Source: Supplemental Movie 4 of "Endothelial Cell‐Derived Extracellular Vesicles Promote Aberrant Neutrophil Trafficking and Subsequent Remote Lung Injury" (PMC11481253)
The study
The authors study neutrophils (PMNs) that cross the vessel wall back into the blood (reverse transendothelial migration, rTEM), using mice with sepsis caused by cecal ligation and puncture, patient blood and cell transfer, and ask how they relate to lung injury.

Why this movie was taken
It belongs to the adoptive transfer experiment. Normal PMNs, or PMNs given an rTEM-like phenotype in vitro with TNF-α, were stained with PE-conjugated anti-Ly6G and injected intravenously into normal C57BL/6J mice. According to the caption, this movie is the normal-PMN group. Confocal intravital imaging of the lung in an anaesthetised mouse: red, Ly6G-labelled PMNs; green, FITC-dextran in the pulmonary microcirculation. Single panel. 13 frames, one every 30 s; the printed clock runs from 00:00:00 to 00:06:00 (6 min). Scale bar 25 µm. The paper counts PMNs 3 h after transfusion; whether this movie was taken exactly then is not stated.

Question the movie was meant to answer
Where are the transferred normal PMNs in the lung microcirculation, how many are there, and do they stay, move or leave over these minutes?

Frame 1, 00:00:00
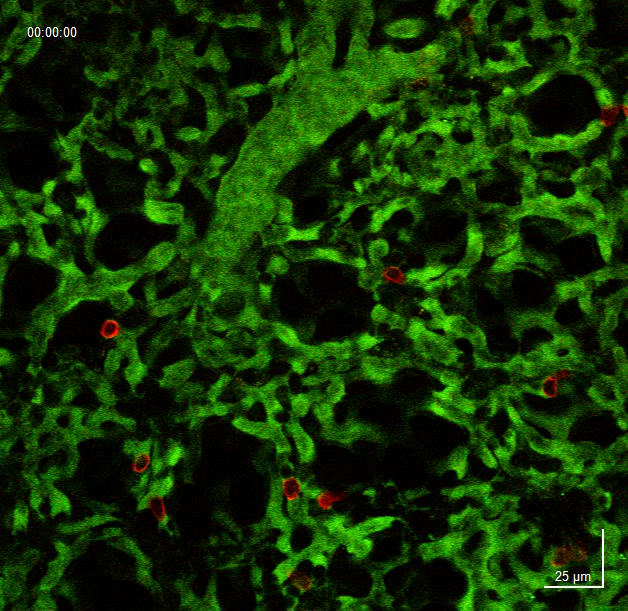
The lung's gas-exchange surface is a mesh of capillaries wrapped around alveoli, fed and drained by larger vessels. FITC-dextran marks the plasma here, so the mesh and one branching vessel about 20-27 µm wide are filled, while the airspaces stay dark. The dextran is largely confined to vessels, with no obvious flooding of alveoli, consistent with an intact barrier in this normal recipient.

Neutrophils are often wider than the capillary segments they must cross: mouse lung capillaries have been measured at under 5 µm, and most lung neutrophils there deform and pass slowly (PMC12126238). They therefore form a "marginated" pool even without inflammation. The experiment asks how transferred normal PMNs behave in this bed, as the comparison for TNF-α-treated, rTEM-like cells.

About eight PMNs are distinct, with several dimmer ones probably above or below the focal plane. They are scattered singly or in loose pairs, mostly in the capillary mesh, and none is clearly inside the large vessel's lumen. Ly6G outlines the surface of cells roughly 7-9 µm across. Some are round and others elongated, probably fitted to narrow segments. One round cell borders a dark airspace; a septal capillary is likely, but a single optical section cannot exclude an extravascular position. Whether any are arrested, crawling or passing through needs the later frames.

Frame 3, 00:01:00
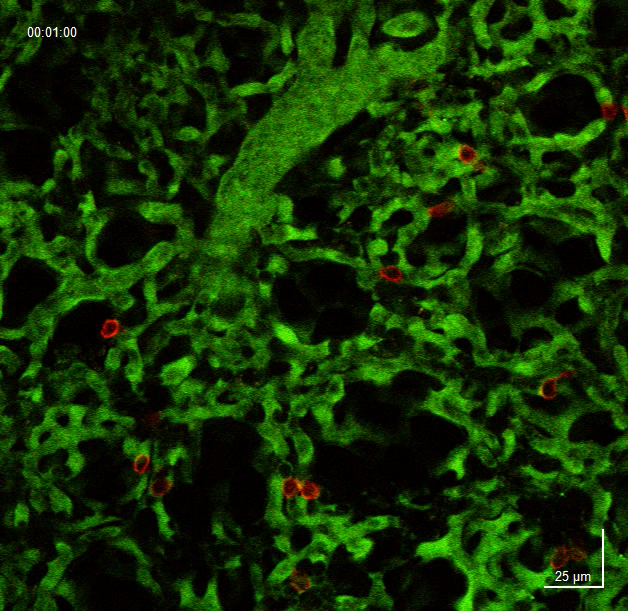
The transferred PMNs are behaving as a mixed marginated pool: most are held in place, a few creep along, and others come and go within a frame or two. At least six stay put for the full minute, including the round cell bordering the airspace and the one with a thin tail, so they are retained rather than carried by flow.

Two others shift steadily. One of the lower pair moves about 9 µm toward its stationary neighbour, and another moves about 8 µm until it touches a resting PMN. Such speeds fit crawling on endothelium or slow squeezing through segments; free flow would be far faster.

By 30 s, PMNs appear beside the large vessel's capillary field and around a nearby alveolus. One remains nearly fixed, another probably shifts and elongates along a septal capillary, and some are gone by 1 min. These are probably arrivals and departures, but capillary outlines also change, so tissue moving through the focal plane could explain some.

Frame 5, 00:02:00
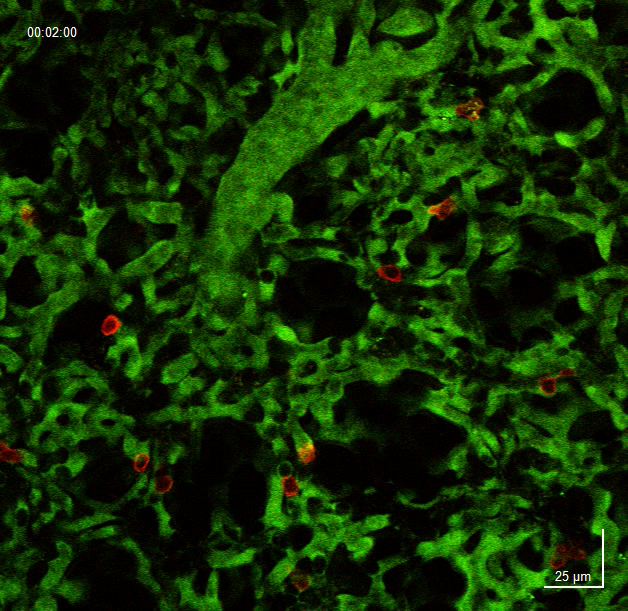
The transferred PMNs now split into a retained core and a smaller exchanging fraction. About eight hold their sites, including the airspace-bordering cell, now in place for two minutes, and the tailed cell. The cell that crept toward its neighbour has largely stopped, so movement is intermittent. One retained cell at an alveolar margin becomes angular and pointed while barely advancing, probably adjusting its shape within a capillary segment.

Retention can also end quickly. A PMN held beside a round alveolus for the first minute is gone by 1:30, when a stretched PMN lies about 16 µm farther along the capillary ringing that alveolus; by 2:00 this one is gone too. One cell leaving along the septum is the simplest reading, though two cells are possible.

Cell-cell contact is temporary: the touching pair remains together at 1:30, but by 2:00 one partner has gone and a PMN occupies a capillary about 15 µm away. It may be the same cell released into that segment, or a different arrival.

Elsewhere, a PMN near the large vessel vanishes by 1:30 and an irregular one appears about 20 µm away at 2:00; identity is uncertain. Others appear at the field's edge. Overall numbers stay similar, with no visible net clearance or accumulation.

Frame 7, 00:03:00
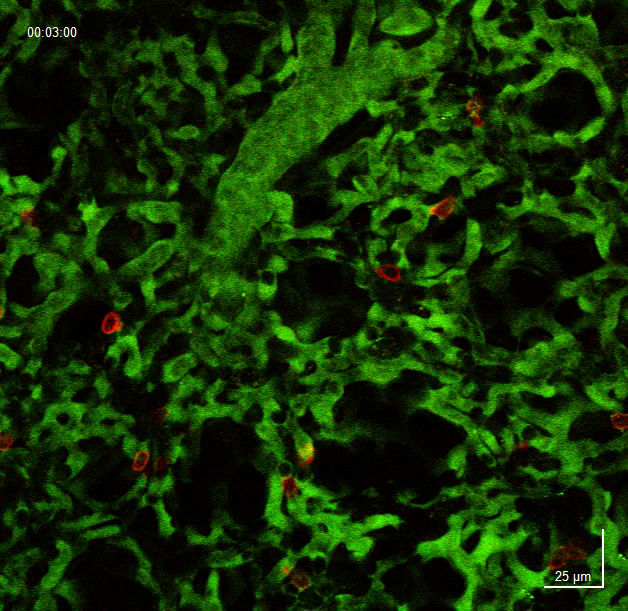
The retained core loses a member: the tailed PMN, held in one place for two minutes, fades at 2:30 and is gone with its tail by 3:00, through either release or loss of focus. About eight other transferred PMNs keep their sites, including the airspace-bordering cell. Retention is not rigid. The irregular cell near the large vessel draws out into a narrow form over the same spot, probably remodelling its shape within the capillary bed.

Contact between PMNs is reversible in both directions. A PMN is again beside the resting partner at 2:30, with the upper capillary segment empty of label, and by 3:00 the arrangement reverses. One cell may be shuttling about 15 µm with pressure swings, or two cells may alternate in the focal plane.

The earlier creeper shrinks at its resting place at 2:30 while a dim profile appears just ahead of it; by 3:00 only a dim profile remains, about 8 µm on and beside the neighbour. It probably slid onward and partly out of focus, though a second cell is possible. A faint PMN and another at the field's edge appear; capillary outlines also change there. Numbers remain similar.

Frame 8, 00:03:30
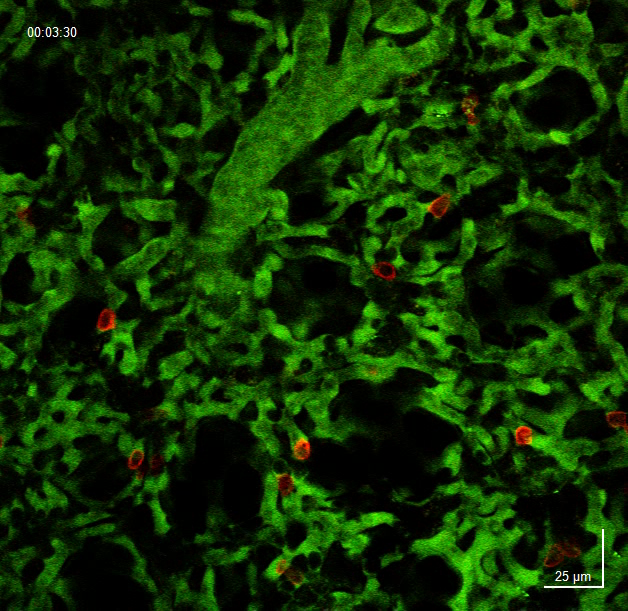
The transferred PMNs remain mostly retained at 3:30. The core cells, including the irregular one near the large vessel, keep their places relative to the capillaries; the whole field shifts about 2 µm, so that common displacement is not crawling.

The clearest change is at the septum right of the large central airspace, where the faint PMN seen at 3:00 is now a compact, strongly labelled cell abutting a dextran-filled segment. Allowing for drift it has moved only about 3-4 µm, so it probably entered the focal plane from just above or below rather than arriving from afar.

Across that airspace, the PMN in the upper capillary segment stays there and now fills its end, where plasma overlapped it before. The shuttling has at least paused, perhaps because the cell has lodged.

The airspace-bordering cell changes from a ring to a fuller, more angular profile, either through reshaping or through a section nearer its surface. A faint spot in the capillary arc above the airspace may be another PMN. Numbers remain similar.

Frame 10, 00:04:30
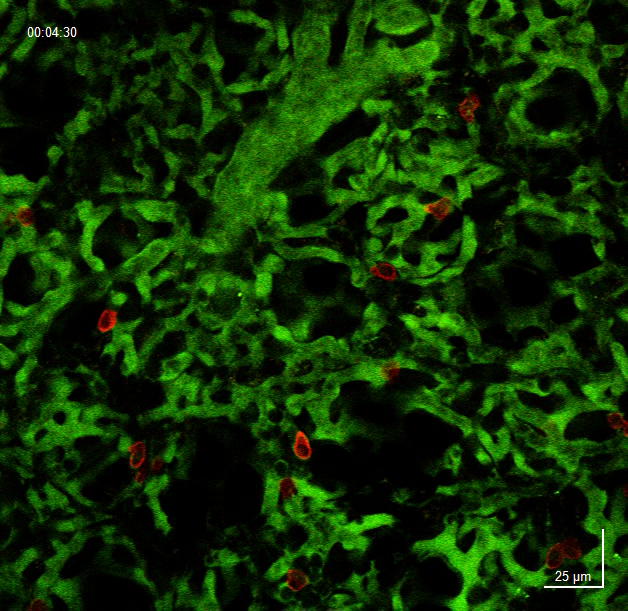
The retained PMNs keep their sites through 4:30, while exchange with the mobile fraction continues at single septal capillaries. The bright cell beside the central airspace stays in view for only about a minute: by 4:00 it has become two-lobed, and by 4:30 only a faint trace remains where dextran fills the segment. It may have squeezed through a narrow point and been released, but capillary outlines change there too, so a slide out of focus is equally possible.

The cell lodged in the upper capillary segment instead draws into a teardrop with its tip toward the lumen, probably conforming to its tapering space. By 4:00 a smaller labelled profile becomes distinct against the retained neighbour of the earlier creeper, and at 4:30 that neighbour stretches and puts out a blunt side bump without leaving. A PMN is probably settling against it or moving into focus. Near the bottom, a two-part profile becomes one rounded cell, either because one PMN pulled its rear forward or because a partner left.

In the arc above the airspace, the faint spot is now a recognisable PMN about 7 µm along, possibly the same cell. The airspace-bordering cell shows a rim again without moving. Loss and appearance roughly balance, with no net clearance.

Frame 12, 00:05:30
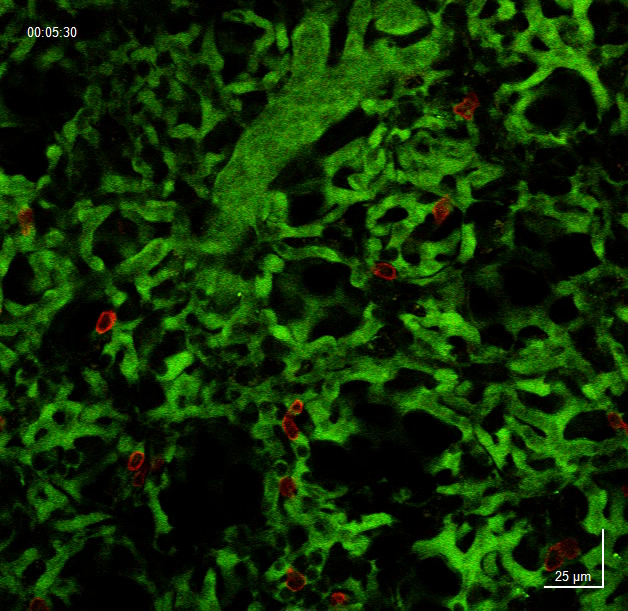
A retained PMN is now working its way along a narrow septal capillary, so its lodging beside the central airspace was a pause, not a permanent arrest. The teardrop cell advances in the direction its tip pointed: it lengthens by 5:00 and by 5:30 has a small front lobe joined to a larger rear one, its centre about 12 µm on. This hourglass probably marks a constriction, with pressure and active reshaping both possible drivers; a second PMN touching it is less likely. Behind it, a dextran-rimmed, unlabelled round cell, perhaps an erythrocyte, occupies the vacated space.

The PMN in the arc above the airspace is gone by 5:00 and plasma fills its place, consistent with release, though loss of focus is possible. Another PMN appears near the bottom by 5:30. Elsewhere the core holds its sites while reshaping: the lower-left elongated cell shortens, and the irregular cell near the large vessel extends points. Numbers remain similar.

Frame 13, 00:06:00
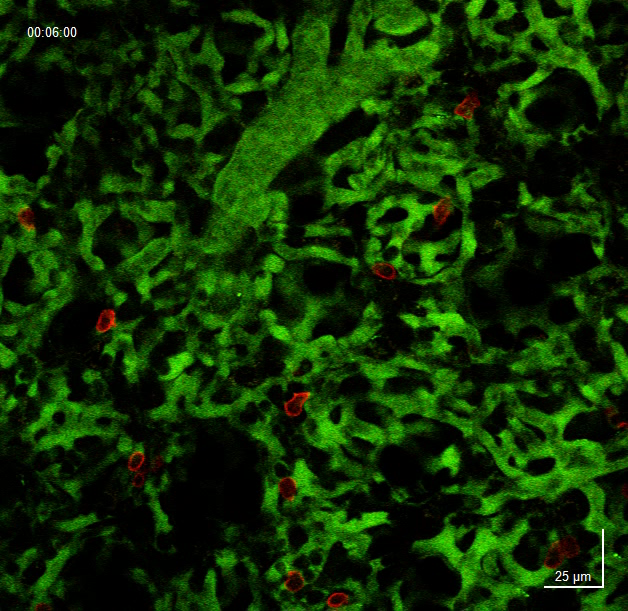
The PMN in the septal capillary has probably completed its squeeze: by 6:00 its two lobes have become one body at the former front, with a sharp tip pointing onward and its centre about 7 µm farther along. The rear drawing into the front favours one deforming cell over two touching cells. The new tip could be an active protrusion or moulding by the next segment.

This last step is less certain than the earlier ones, because the tissue beside the cell also changes abruptly. Sharply bounded capillaries replace much of the large central airspace within 30 s, while the large vessel and the mesh around it hardly change. The local septum has probably moved or refolded through the focal plane; dextran leakage should instead give a diffuse haze. A rear lobe or second PMN could have left the plane in the same shift, and so could parts of the PMN at the right edge, which shrinks to fragments.

The recent arrival near the bottom stays put but broadens into a complete oval rim, probably by settling into the focal plane. Most core PMNs, including the airspace-bordering cell, hold their sites to the end. Over six minutes, normal PMNs show prolonged retention with limited exchange and no obvious net clearance; comparison with rTEM-like cells requires the other group.

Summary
Lung capillaries are narrow enough that neutrophils must deform to pass (under 5 µm in one mouse study, PMC12126238), so even a healthy lung holds a marginated pool of slowly transiting cells. The transferred normal PMNs entered this kind of pool. Dextran outlined the perfused mesh without obvious alveolar flooding, and PMNs occupied mainly capillaries rather than the large vessel's lumen.

About six sites, including the one bordering an airspace, held a PMN from 0:00 to 6:00. Three others, near the large vessel, at an alveolar margin and at the left edge, were filled between 1:00 and 2:00 and stayed occupied. Two cells that first seemed stable were lost: one beside a round alveolus after 1:00, probably along its septal capillary, and the tailed cell by 3:00.

A smaller fraction changed. Five PMNs appeared at 0:30, three of them gone by 1:00. Another appeared beside the central airspace by 3:30 and was nearly gone by 4:30. One stayed lodged in a septal capillary from 3:00, became a teardrop by 4:30, then advanced about 18 µm by 6:00, probably squeezing through a constriction. Gains and losses roughly balanced.

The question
The movie answers this partly. Normal PMNs lie singly or in loose groups in the alveolar capillary mesh, with roughly 8-10 distinct and several dim cells per field (0:00, 2:00, 6:00), and about 12 distinct at 0:30. Most stay for minutes, some reshape or move intermittently, and a few appear or disappear; no net clearance is obvious.

Movement is clearest in the first minute, when two cells each shifted 8-9 µm, and from 4:30 to 5:30. Turnover is greatest in the first minute and continues at single sites later. True departure is uncertain, because one optical plane and shifting tissue can hide cells, especially after 5:30, and 30 s sampling misses fast transit. The companion field of the rTEM-like group shows several times more labelled cells in a similar area, but one unmatched field per group cannot establish a difference, total lung retention or an effect on injury.

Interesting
1. Lodging can be reversible. The septal PMN waited, tapered, then advanced, suggesting that its passage depended on deforming to fit. I am fairly confident of the movement up to 5:30, less so of the last step, when the local tissue shifted, and of its driver. Fast volumetric imaging with actin or β2-integrin inhibition, alongside pressure recording, could separate crawling from pushing by flow.

2. PMNs may impede local traffic. Round, dextran-excluding bodies sit beside the retained PMN below the septal capillary and around the lower one, in similar positions for most of the movie. They could be stalled erythrocytes or unlabelled leukocytes, but also capillary cross-sections; confidence is low. In another setting, kidney injury, neutrophils held in lung capillaries do reduce flow (PMC12077900). Labelling erythrocytes and endogenous leukocytes and tracking flow would test this here.

3. Some sites seem to favour retention, staying occupied while nearby cells come and go. Even the septal spot beside the central airspace was visited twice, at 0:30 and again from 3:00. Narrow geometry or local adhesion could explain it, though anti-Ly6G or handling might promote retention; confidence is moderate for persistence, low for cause. Mapping repeated occupancy against capillary diameter and ICAM-1, with endogenous reporter PMNs as controls, would help.

